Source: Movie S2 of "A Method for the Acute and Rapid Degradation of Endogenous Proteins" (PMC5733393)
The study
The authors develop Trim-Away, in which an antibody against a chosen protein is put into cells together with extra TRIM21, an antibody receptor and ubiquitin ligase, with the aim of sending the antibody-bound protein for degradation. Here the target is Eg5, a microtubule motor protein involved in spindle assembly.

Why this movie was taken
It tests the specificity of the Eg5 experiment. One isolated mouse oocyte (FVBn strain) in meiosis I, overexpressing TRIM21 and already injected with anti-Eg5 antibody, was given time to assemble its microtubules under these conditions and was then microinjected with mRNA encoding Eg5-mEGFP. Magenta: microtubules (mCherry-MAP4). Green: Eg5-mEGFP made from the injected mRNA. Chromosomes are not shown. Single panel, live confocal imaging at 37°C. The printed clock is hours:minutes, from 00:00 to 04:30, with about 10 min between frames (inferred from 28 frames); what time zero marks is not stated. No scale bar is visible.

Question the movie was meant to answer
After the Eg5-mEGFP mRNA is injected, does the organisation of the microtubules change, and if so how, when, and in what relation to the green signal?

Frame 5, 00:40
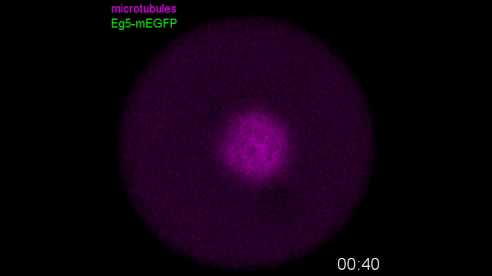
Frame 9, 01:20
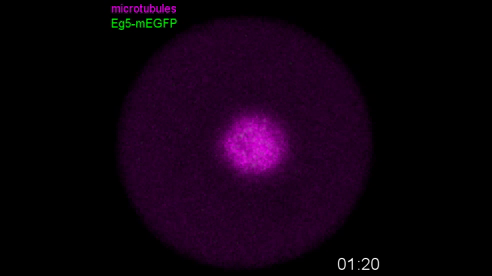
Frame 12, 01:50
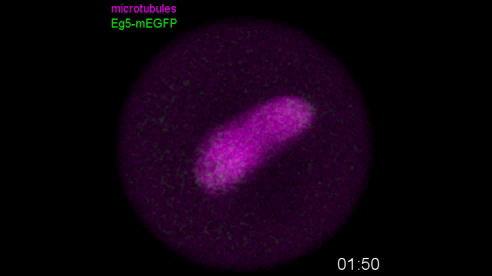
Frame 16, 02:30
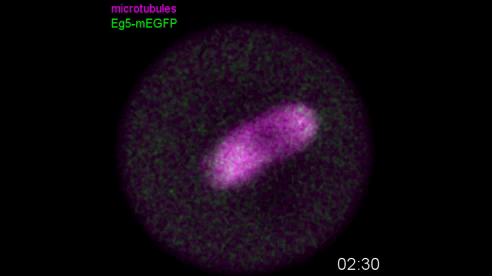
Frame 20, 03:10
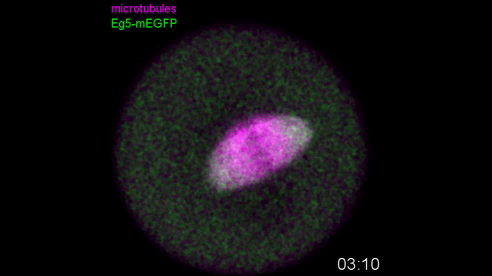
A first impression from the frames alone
Bipolarisation is switch-like and occurs while visible Eg5-mEGFP is still scarce. Seen: the array is still round at 01:30, lopsided and elongated at 01:40, and a long two-ended body at 01:50, while Eg5-mEGFP is faint compared with its later level. About 90 minutes of apolar state end within two or three frames. Known: Eg5 slides antiparallel microtubules apart, and normal mouse oocyte balls usually elongate more gradually. Inference: the array was probably poised, with polymer, organising centres and inward forces already mature, so that motor crossing a threshold tipped the force balance. Unlabelled residual Eg5, delayed spontaneous assembly or a cell-cycle step could also set the moment.

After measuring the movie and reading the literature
Ball of fibres quickly becomes elongated spindle
In one mouse egg cell stripped of the motor Eg5 and then given it back, the round microtubule ball became a two-ended spindle within about 20 minutes, while the visible motor was well below its later peak; one cell cannot show whether a motor threshold caused the jump.

The deciding tests are missing: this is one oocyte, with no graded or motor-dead mRNA, no late inhibitor and ten-minute sampling. What follows is a confirmed event with an untested explanation.

The oocyte begins with a round microtubule ball because its Eg5, the motor that slides antiparallel microtubules apart, has been removed. The first reader saw the ball become two-ended abruptly while new Eg5-mEGFP was faint. The pixels agree. Aspect ratio stays at 1.02-1.10 for ten frames, then reaches 1.80 and 2.70. The length steps are 18-33 times the earlier scatter at five thresholds. Shape changes over about two frame intervals; green on the array takes about 94 min. The early green is real: at matched red brightness it climbs from 3.8 to 21.4 over frames 8-10, which bleed-through cannot produce. A long spindle merely rotating into view would have needed near-exact alignment with the optical axis for ten frames.

Several measurements weaken 'switch-like while scarce'. The display is clipped at black, so onset at 14 percent of peak could be 19-35 percent. Mean green barely changes during the jump, but total green on the array nearly doubles. Aspect ratio creeps upward just beforehand. The two main length steps are nearly equal, as constant-speed sliding would give.

Two additions matter. The ball was condensing and brightening before any green was visible, which fits maturation without the motor. Once elongated, the spindle shortened while Eg5 kept rising, so length does not simply follow Eg5.

Eg5 return very probably permits elongation: 19 of 19 water-injected oocytes stayed monopolar, while all 15 given Eg5-mEGFP became bipolar (about 73%) or multipolar, and elsewhere rescue required the motor domain. That does not show a threshold. Graded Kif11 loss gives partial bipolarity, which counts against a simple low threshold in normal oocytes. A cell-cycle step could also set the minute.

The source paper reports the transformation and prints what appears to be this oocyte in Figure 3E, round at 1 h 40 and long at 2 h 00 with faint Eg5. It does not discuss speed or level. Figures S4, S6 and S7 do not show the rescue. The nearest paper, PMC12457643, covers Kif11 dose and rescue. What remains new is a single time course of late Eg5 return.

Verdict: real and fast in one oocyte, with Eg5 as the likely cause. Whether the array was poised or crossed a threshold cannot be told.

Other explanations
1. Delayed spontaneous assembly without Eg5. For: condensation begins before any green. Against: 19 of 19 water controls monopolar. About 0.05.
2. A cell-cycle step sets the minute while Eg5 is permissive. For: CDK1 activity rises gradually and promotes bipolarisation; the ball matures before green. Against: onset closely follows green, and anaphase/extrusion comes only at 03:20-03:30. Not separable in one oocyte; about 0.25 as co-determinant.
3. Constant-speed sliding with no threshold. For: +38 then +34 px; total Eg5 still rising. Against: green on the ball at 01:10-01:30 with almost no elongation. About 0.35.
4. An already long spindle rotating into view. For: the ball cross-section shrinks and brightens, and the visible microtubule sum rises 448k to 608k from frame 10 to 11. Against: hiding the frame-12 body as aspect ratio 1.10 or less needs its axis within 10.5 degrees of the optical axis (about 1.7% for a random axis), and within 4.6-7.3 degrees at 1.02-1.05. About 0.04 as the whole explanation; partial tilt at frame 11 (within 36 degrees) is not excluded.
5. Bleed-through or display artefact for the early green: bleed-through rejected by; clipping remains and weakens 'scarce', not the shape change.
6. Residual or dark Eg5: immunoblot shows none detectable before rescue, but immature mEGFP-tagged Eg5 is not excluded and would mean more motor than seen.

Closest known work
NEAREST: PMC12457643 (opened). Same: the mouse oocyte ball needs Kif11/Eg5 to elongate; RNA rescues, motor-dead RNA does not; dose matters. Differs: RNA given at GV stage, controls elongate gradually, reduced dose gives partial bipolarity; no acute return to a mature ball. Left as new: the time course, in one oocyte, of shape against Eg5-mEGFP level when Eg5 returns late.
PMC5797964 (opened): HSET overexpression brings bipolarisation from 4 h 03 to 1 h 19 after nuclear envelope breakdown; HSET inhibition leaves a ball that shrinks slightly (25 to 22 um). Same: motor level sets timing. Differs: other motor, no add-back.
PMC11962486 (passages): simulated monopolar aster that becomes bipolar with kinesin-5. Differs: theory, no oocyte.
PMC7253481 (passages): meiosis I assembly 4-6 h, meiosis II <1 h; Prc1 dependence.
PMC12214816 (passages): CDK1 timing, MPS1; supports rival 2.
Inhibitor washout in somatic cells giving rapid bipolarisation is recalled only, a lead and not a test.

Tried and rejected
Segmentation artefact: Otsu, fixed and half-maximum thresholds agree. Splices or duplicates: none. Saturation: none within the mask through frame 20. Bleed-through as the early green: rejected at matched red level, replacing the weaker argument I first made. Rotation as the whole explanation: needs near-exact alignment for ten frames. mmc6 as control: shows no microtubules. Length in micrometres: not claimed, no scale bar in the movie. Searches for a switch-like Eg5 response in oocytes found no closer report.

